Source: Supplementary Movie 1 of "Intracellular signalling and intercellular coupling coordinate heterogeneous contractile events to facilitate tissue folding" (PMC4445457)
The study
The authors film the ventral epithelium (presumptive mesoderm) of living Drosophila embryos at gastrulation, detect bursts of myosin activity in single cells by computer, and ask how these relate to changes in apical cell area, to developmental time and to neighbouring cells. Embryos depleted of the transcription factor Twist are used for comparison.

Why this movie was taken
It is the wild-type example, filmed during the period of ventral furrow formation. The embryo is mounted ventral side up and imaged by confocal microscopy. Magenta is Gap43::mCherry, which marks cell membranes and so cell outlines; green is Sqh::GFP, the myosin II regulatory light chain, used as a proxy for contractile force. The colour assignment is inferred from the paper's figures and methods. Single panel. The printed clock, read as min:s, runs from 00:00 to 06:35, about 6.7 s per frame. There is a scale bar, but its length is not given; the displayed imaging depth is not stated either.

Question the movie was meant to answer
How do apical myosin and cell outlines behave over time in wild-type ventral cells, and does this behaviour change during the recording?

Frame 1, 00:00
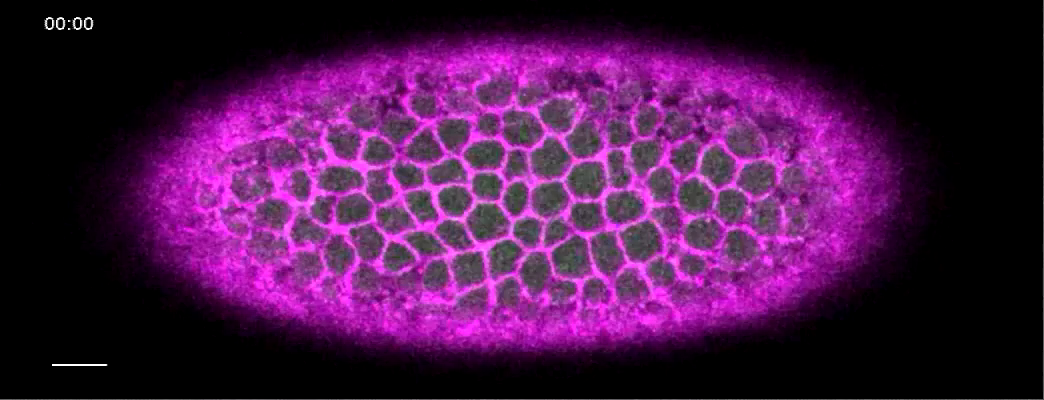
The ventral cells of this embryo form a single epithelial sheet, the presumptive mesoderm, which will fold inward as the ventral furrow. In this tissue, Twist and Snail are known to switch on signalling through the secreted ligand Fog and the transmembrane protein T48, which activates RhoA and Rho kinase at the apical surface. Rho kinase phosphorylates the myosin II regulatory light chain, so motors assemble on the apical actin mesh and pull on the adherens junctions, shrinking the cell's outer face. Earlier work showed that this pull comes in pulses, and that some of the area lost in a pulse can be held between pulses. Here Sqh::GFP reports where myosin gathers and Gap43::mCherry reports apical outline, so force and shape can be compared cell by cell.

At this moment the cells appear not to have begun constricting. Sqh::GFP is faint and diffuse inside each outline, with no bright apical foci or fibres, so little myosin is concentrated at this level. The apices are mostly rounded or polygonal, differ in size, and show no consistent stretch along the head-to-tail axis, as expected before strong tissue tension. No furrow is present. The hazy flanks are where the curved embryo leaves the imaging plane.

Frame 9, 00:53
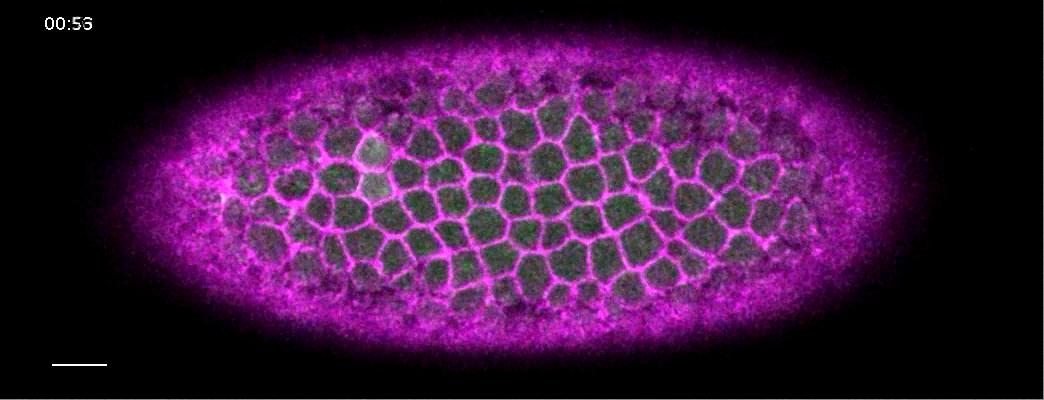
Individual ventral cells begin brief, scattered bouts of apical myosin activity, while the sheet as a whole has not started to constrict. Single cells and adjacent pairs become evenly shaded up to their outlines, then lose the shading. Its abrupt, cell-filling appearance suggests the authors' pulse-detection mask, so it marks a detected burst rather than myosin distribution. More direct evidence is a compact Sqh::GFP focus that brightens inside one flagged cell and is gone by 00:53, consistent with motors gathering on the medial apical mesh and then dispersing, probably through local RhoA and Rho kinase activity.

Marked episodes last roughly half a minute. In the pair still marked now, one cell began before its neighbour; whether its pull triggered the second or they merely coincided cannot be told from one pair. Apices show no sustained, tissue-wide shrinkage, so these early bursts have produced little lasting constriction. The outlines have become thinner and crisper, perhaps because domed apices are flattening, though a focal shift could do the same.

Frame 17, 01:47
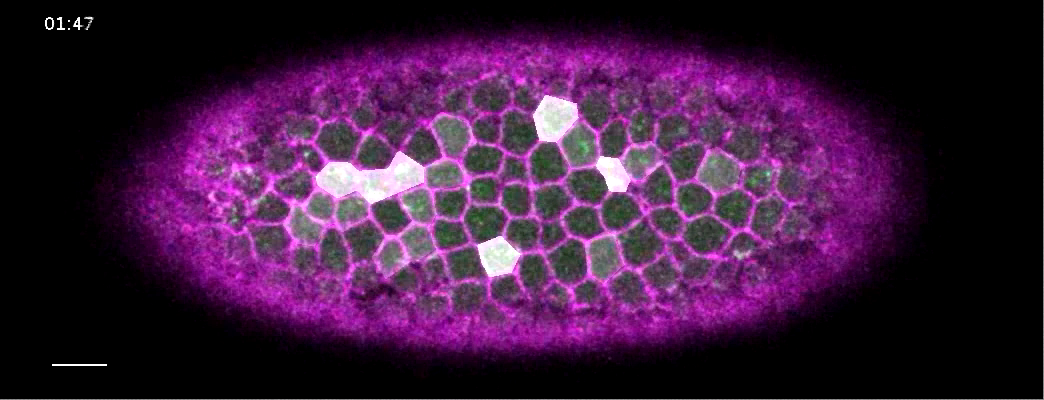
The ventral cells are contracting more often, and increasingly beside active neighbours: flagged cells rise from two to well over a dozen. Sqh::GFP supports this, since small medial foci now appear in several cells, and one cell, flagged from about 01:00, still holds its focus at 01:47, so some bursts outlast the half-minute noted earlier. Probably Fog and T48 signalling is bringing more apices past the threshold for RhoA activation.

Between 01:20 and 01:47 a cluster grows toward the anterior or posterior end as adjoining cells join in sequence. Tension passed through adherens junctions or shared Fog could couple them, but rising activity would also create neighbours by chance. One member of the earlier pair falls silent by 01:20 and is flagged again by 01:47, consistent with repeated pulsing.

Some cells switch from faint to strong fill, so fill strength is an analysis label of unstated meaning, not myosin amount. Most apices remain broad and no furrow has formed.

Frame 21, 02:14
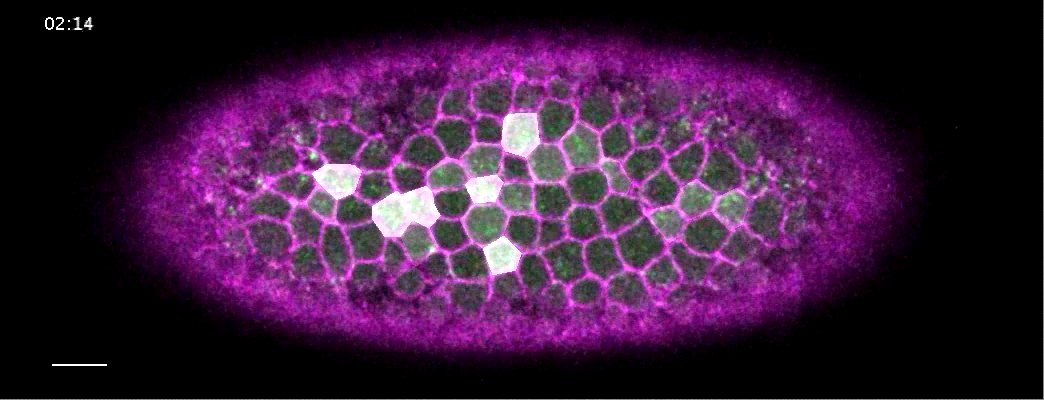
Activity now passes between neighbouring ventral cells rather than recruiting many more of them: about as many are flagged as before, but membership turns over. A small central cell gathers Sqh::GFP by 01:53, is flagged by 02:00 and still is. The cell beside it was flagged slightly earlier, and two others touching it join by 02:07 and 02:14. In the flagged row, cells switch off one after another; the first restarts at 02:14 after about 20 seconds of silence, further evidence of repeated pulsing.

The last cell of that row to stop ends about 14% smaller than at 01:47, suggesting that some constriction is retained, probably by actin and residual myosin holding the apex. Its neighbour, which stopped just before, has changed little by 02:14, so retention is not yet general. A quiet cell bordering the row also keeps its area, to within about 2%, until it is flagged at 02:14. This gives no sign that stretch by its contracting neighbours set it off; tension without visible stretch, shared Fog or chance overlap all remain possible. Most other apices remain broad, and there is still no furrow.

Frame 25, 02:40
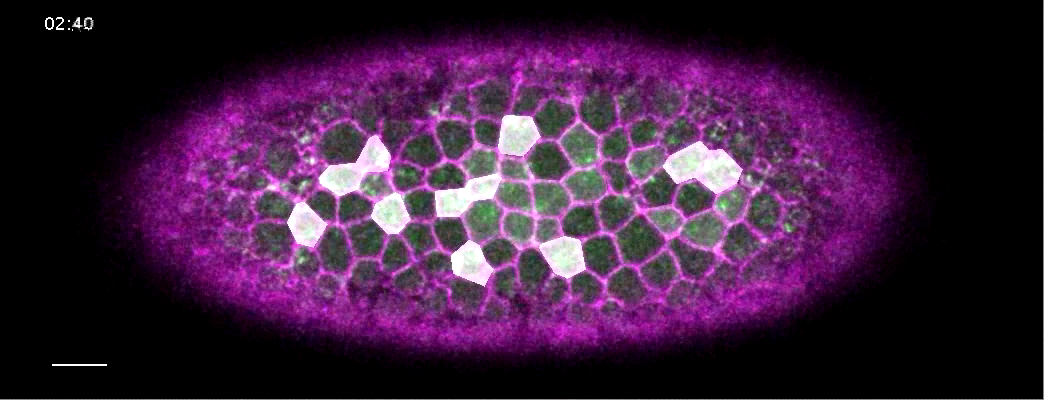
Ventral cells keep recruiting their neighbours into bursts, now at several places along the sheet. Strongly filled cells rise from six to eleven, and four of the seven newcomers touch one already filled. By 02:27 a previously quiet cell joins the recent pair to the small central cell, making a continuous row of four. By 02:34 one row member and another cell nearby fall silent while the neighbours that joined them stay active. This sequence fits junctional pull or shared Fog coupling adjacent apices, but chance overlap remains possible.

Constriction is uneven. The cell that falls silent outside the row still looks smaller at 02:40 than at 02:14, suggesting its actomyosin mesh is holding some shortening. A broad lateral cell stays flagged throughout with little net loss of area, so detected myosin activity does not guarantee constriction; neighbouring pull or weak coupling to junctions could be resisting it. Faint medial Sqh::GFP patches persist near the centre. Most apices remain open, and no furrow has formed.

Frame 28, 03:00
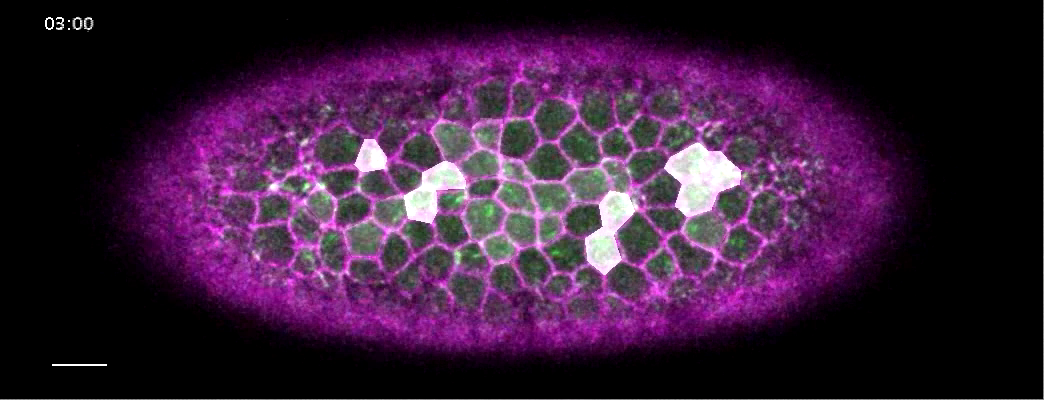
Ventral cells are passing activity to their neighbours again, and several now keep both myosin and a smaller apex after their bursts. Beside the pair at the end of the four-cell row, one neighbour is flagged at 02:47 and another at 02:54. By 03:00 the original pair is silent while both newcomers stay active. Strongly filled cells fall overall from eleven to eight, so this is turnover rather than growing recruitment; junctional pull, shared Fog or chance could each produce it.

Both silent cells look narrower than at 02:40, and one retains a Sqh::GFP streak. Two cells nearer the lateral edge also end their strong flags smaller, with medial foci still present. Myosin left on the apical mesh is probably resisting re-expansion, as a ratchet would. The cell flagged on the opposite side ends its burst by 03:00 with little lost area and no clear focus, so retention is not universal. There is still no furrow.

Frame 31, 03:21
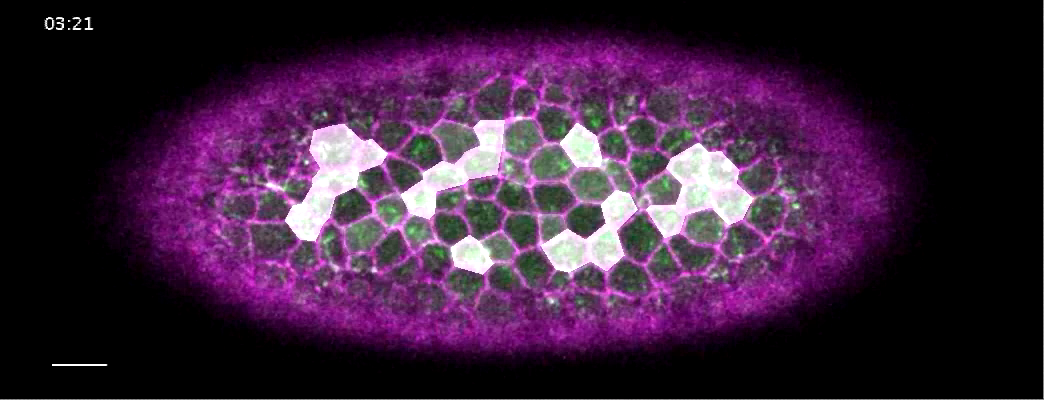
Ventral cells are now adding contractions faster than they end them: strongly filled cells rise from eight to nineteen, and all eight active at 03:00 are still active, where the previous interval was mostly turnover. Seven of the eleven newcomers border a cell already flagged when they join.

The spread is not a single wave. Toward one end, a cell beside the lone active one and another farther off are flagged by 03:07, the cell between them by 03:14, and a broad neighbour by 03:21. Near the centre, another cell bridges an older pair to a separate newcomer. Local coupling through junctions or shared Fog could do this, but four newcomers start apart from active cells, so rising tissue-wide signalling probably contributes.

One isolated newcomer already held bright Sqh::GFP patches before its flag, supporting a real burst, yet it has lost little area by 03:21. Medial myosin also strengthens in unfilled cells near the central pair. Most apices remain broad and no furrow has formed, so recruitment is running ahead of constriction.

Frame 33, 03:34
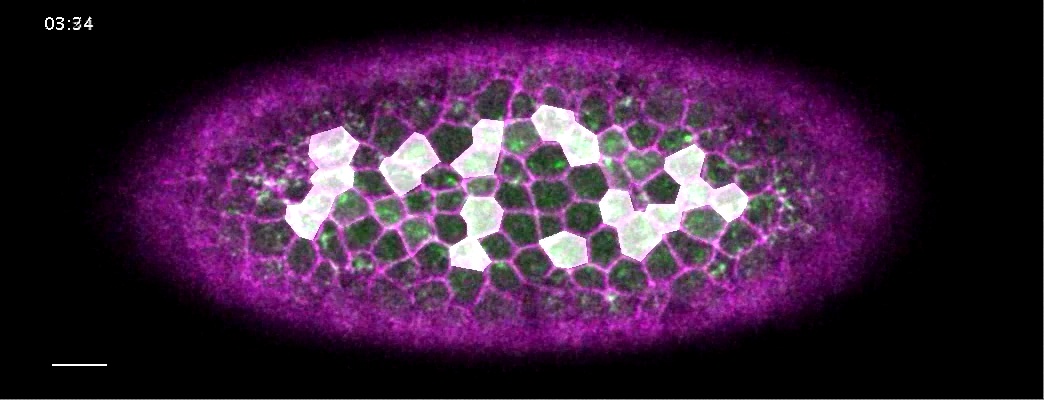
Ventral cells are back to trading activity between neighbours at a nearly constant level: five cells join the strongly filled set, five leave, and about nineteen remain. This checks the net growth of the last interval, so recruitment rises in steps rather than steadily. All five newcomers touch an active cell. One already held medial Sqh::GFP foci before joining beside the central row at 03:27, and a cell touching it follows by 03:34. Another bridges the two groups nearer one end. Junctional pull or shared Fog could favour such pairings, though with this many active cells chance contacts are also likely.

Two members of the row fall silent, one by 03:27 and the next by 03:34. The first looks smaller than at 03:21; the second still carries a bright medial focus, so actomyosin outlasts its detected burst and probably helps hold its apex. In a nearby central cell, a focus also persists after its faint fill ends, with little area lost. Most apices remain broad, with no furrow.

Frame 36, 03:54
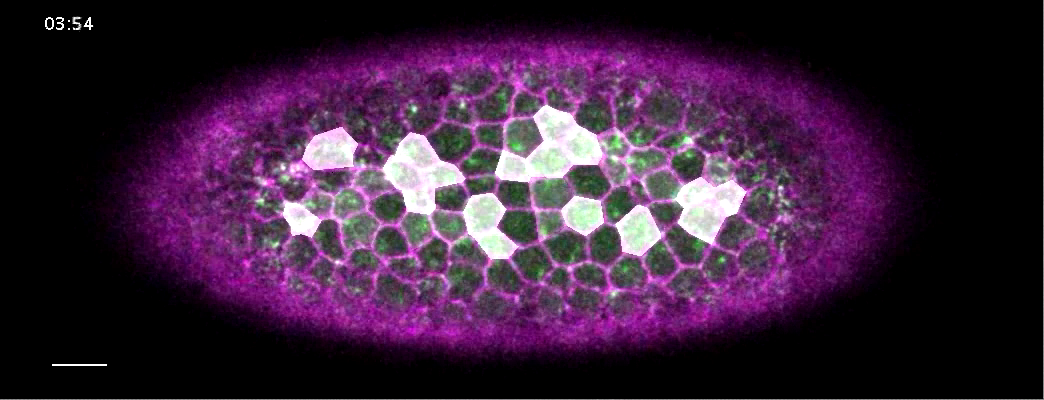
Ventral cells keep handing activity to adjoining cells while the overall level dips slightly: seven join the strongly filled set, nine leave, and all seven newcomers border an active cell. Near the centre, a cell beside an active pair already has a bright medial Sqh::GFP focus at 03:34, is flagged by 03:41, and is followed at 03:54 by a smaller neighbour that also held myosin foci beforehand. These foci suggest that some cells already carry contractile mesh before the detector marks them, so flag order need not show who triggered whom; junctional pull, shared Fog and chance remain possible.

Outcomes still differ, even between neighbours. Two touching central cells fall silent at 03:47 and 03:54: the first is back near its 03:34 size by the end, while the second ends about 18% smaller and retains a focus, consistent with actomyosin holding the apex. The actin crosslinker beta-H-spectrin, which lies on medial actomyosin fibres, is known to be needed for such ratcheting in this tissue (PMC7403717), though nothing here reports it. By contrast, a cell that stops by 03:41, as its neighbour starts, remains broad through 03:54. No furrow has formed.

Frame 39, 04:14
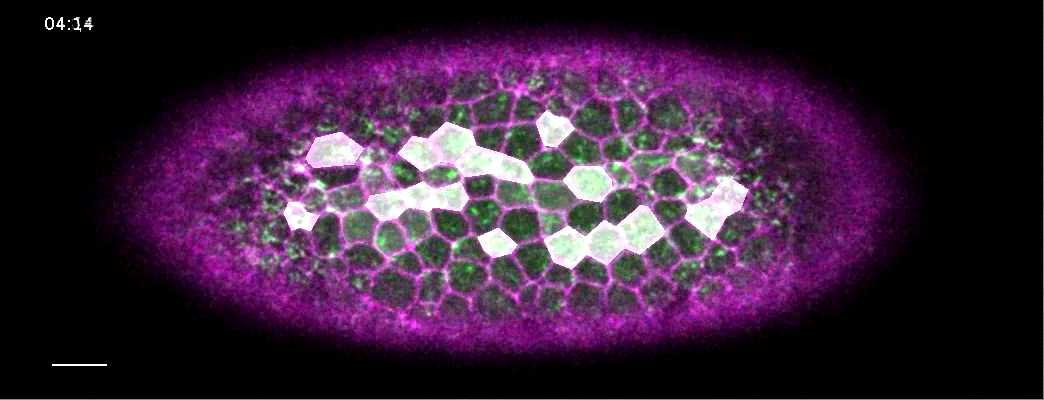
Ventral cells keep exchanging activity at a steady level, but their bursts now briefly link separate groups: seven cells join, seven leave, and about seventeen remain strongly filled. At 04:01 a cell that already held medial Sqh::GFP bridges two central clusters. By 04:07 a broad neighbour and two cells farther along have joined, making a chain of ten that breaks at 04:14 as three of its members fall silent. Every newcomer borders an active cell, consistent with junctional pull or shared Fog but expected partly by chance at this density. In other work, chains of constricted cells here run mainly head to tail and fit a model in which tension prompts constriction (PMC8284804).

Constriction is increasingly kept: tracked apices now average about a fifth less area than at the start. A small cell whose strong flag ended at 04:01 keeps a bright medial focus, gains a faint flag by 04:07 and goes on narrowing to 04:14. A larger cell that stops by 04:14 ends about 17% smaller with several foci. Persisting actomyosin is probably bracing or still shrinking these apices. The broad newcomer has lost little area so far, so neighbours still differ in progress, and there is no furrow.

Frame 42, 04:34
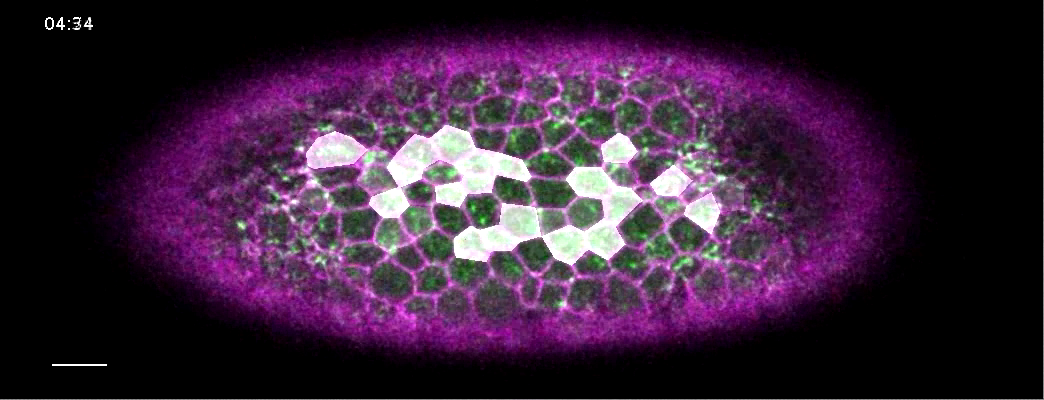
The ventral cells first lose some bursts, then link up again as five cells fire almost together. By 04:28 several have fallen silent, including one of the trio; by 04:34 the newcomers raise the strongly filled set to about nineteen. One reconnects the remaining pair with an active cell nearer the midline. Several newcomers, including this bridge's neighbour and the cell beside the small active one, already held medial Sqh::GFP foci, so motors were present before detection. Near-simultaneous firing fits shared Fog or rising tissue-wide RhoA signalling at least as well as cell-to-cell pull.

Between the central groups, one cell keeps bright medial foci throughout while its apex barely changes. It is the larger cell whose strong burst, marked from 03:27, had ended by 04:14, so its myosin is probably left over from that contraction and may be holding the area already lost rather than shrinking the apex further. Retained constriction remains uneven: the silent trio member stays broad with only weak foci, while the isolated cell that stops by 04:28 keeps its myosin and is slightly smaller. There is no furrow.

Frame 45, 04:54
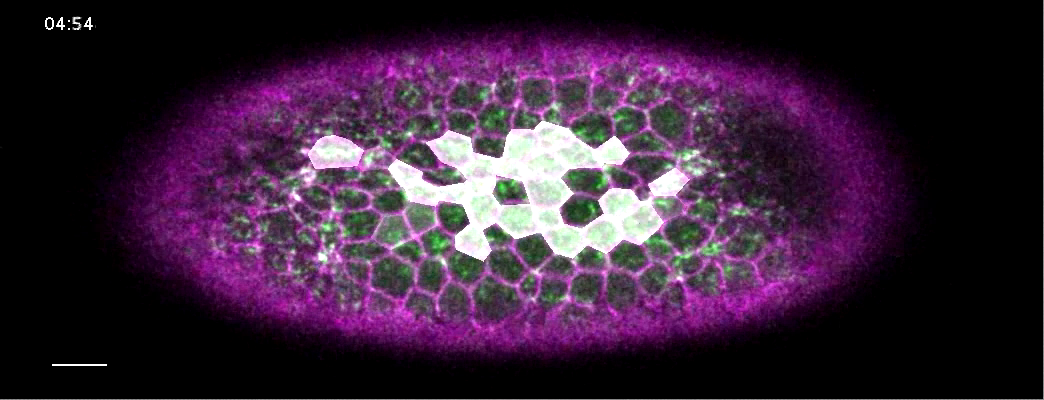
Ventral cells are now recruiting faster than they fall silent. Their separate central groups have merged into one broad contracting patch, and strongly filled cells rise from about nineteen to the low or mid twenties. The cell with persistent bright foci is flagged again at 04:41, about half a minute after its previous burst ended, and links the groups; the myosin it kept between bursts may have been bracing the apex and then fed the next contraction. Broad neighbours fill in by 04:48, and one large cell silent since 04:41 is active again by 04:54, another repeated pulse. Growth along several borders fits rising Fog-driven RhoA signalling plus junctional coupling, though chance contacts are expected at this density.

One unfilled cell, surrounded by active neighbours, gains brighter Sqh::GFP foci by 04:54, probably approaching its own burst. Below the patch, a cell silent from 04:41 keeps foci and a small apex. Another unfilled cell becomes thinner and slightly longer head to tail, perhaps through its own myosin or neighbours' pull. There is no furrow.

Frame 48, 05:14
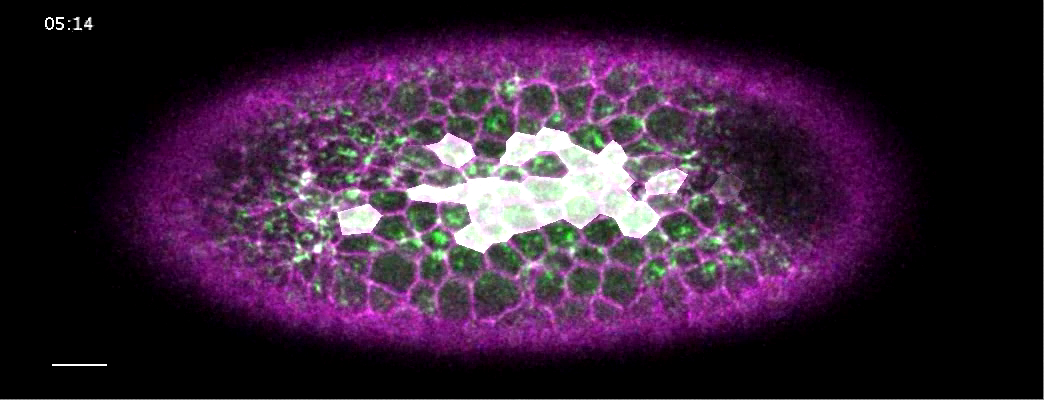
The ventral cells are consolidating their activity into one continuous patch along the midline, with gains and losses roughly balanced. The unfilled central cell whose foci were brightening at 04:54 is flagged by 05:01, as predicted, and the two unfilled, focus-bearing cells farther along follow by 05:08. All three were already bordered by active cells, which fits junctional pull or shared Fog acting on apices that had myosin in place.

Contraction also eases in sequence: three adjoining cells lose their strong flags at 05:01, 05:08 and 05:14. All keep medial Sqh::GFP foci, and the first is faintly flagged again by 05:08, so they are not fully quiet. The first two remain narrow, longer head to tail than across. Retained or renewed actomyosin is probably bracing them; the shape fits constriction being easier across the embryo than along its length, as known in this tissue, though active neighbours could also be deforming them.

Away from the patch, another cell is flagged alone by 05:08, so bursts still start without active neighbours. Foci also strengthen in unflagged bordering cells. There is no furrow.

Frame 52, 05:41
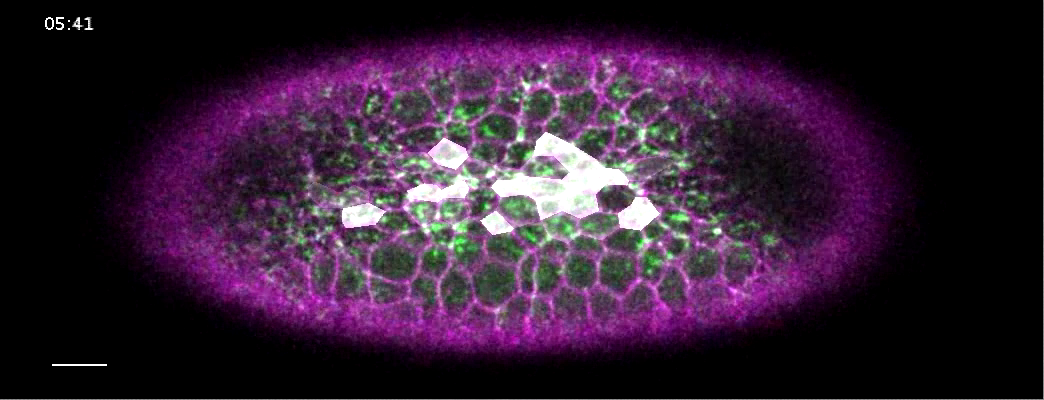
The ventral cells are ending strong bursts faster than they start them, yet myosin is not leaving the apices overall. The continuous patch shrinks in steps, about three cells dropping out at 05:21, three at 05:35 and two at 05:41, and no clear strongly filled newcomer replaces them; about ten cells stay faintly filled. Sqh::GFP foci remain in many silent cells and strengthen in several along one edge, two of which gain faint fill by 05:28. This may be a shift from discrete pulses to persistent actomyosin, as described in this tissue, but a detector needing later frames could also miss bursts near the recording's end.

Two cells that stop at 05:21 diverge: one keeps a medial focus and is faintly filled by 05:41, whereas the other holds little myosin and stays broad. Central apices are increasingly narrow across the embryo, and broad cells on both flanks are drawn steadily toward the midline. Beside the central cells, one weakly labelled cell has become a thin strip pointing toward the midline, probably squeezed or stretched by neighbours. There is still no clear furrow.

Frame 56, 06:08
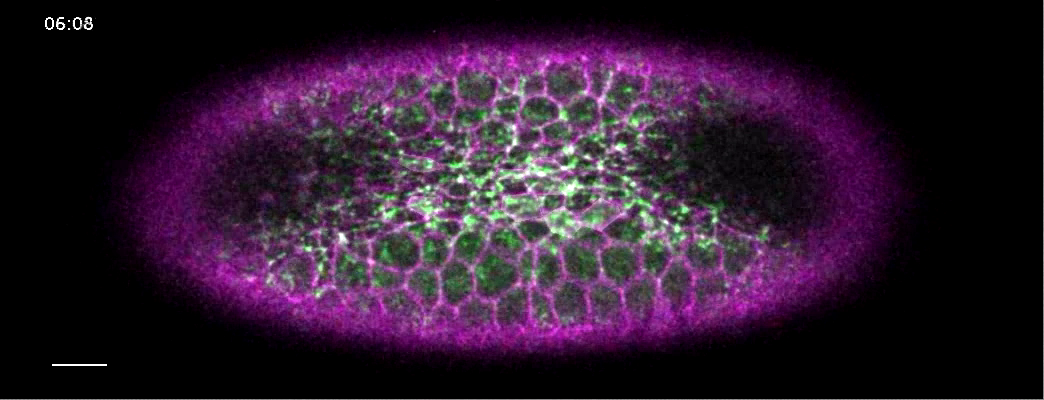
The ventral cells are now contracting as a connected sheet and keep drawing their flanks inward. Broad cells on both sides have moved toward the midline since 05:41 with little change in apical size, while central apices have narrowed into thin, head-to-tail strips. Sqh::GFP remains strong there, its foci increasingly joined into lines crossing several cells. Such supracellular actomyosin, linked through adherens junctions, is known here to carry tension along the embryo, so apices shorten more easily across it.

The last strong flags disappear stepwise, the final four between 06:01 and 06:08, without clear replacements. Because myosin persists in cells losing flags, this does not mean contraction has stopped. The study's Twist-depleted embryo, which forms no furrow on film, likewise loses every flag just before its recording ends while Sqh::GFP foci remain, so a detection limit at the end of a recording probably explains much of this loss.

Myosin-poor cells among active ones also narrow, probably squeezed. The dark areas toward both ends have widened, possibly where the sheet is sinking below the imaged depth, but no clear infold is visible.

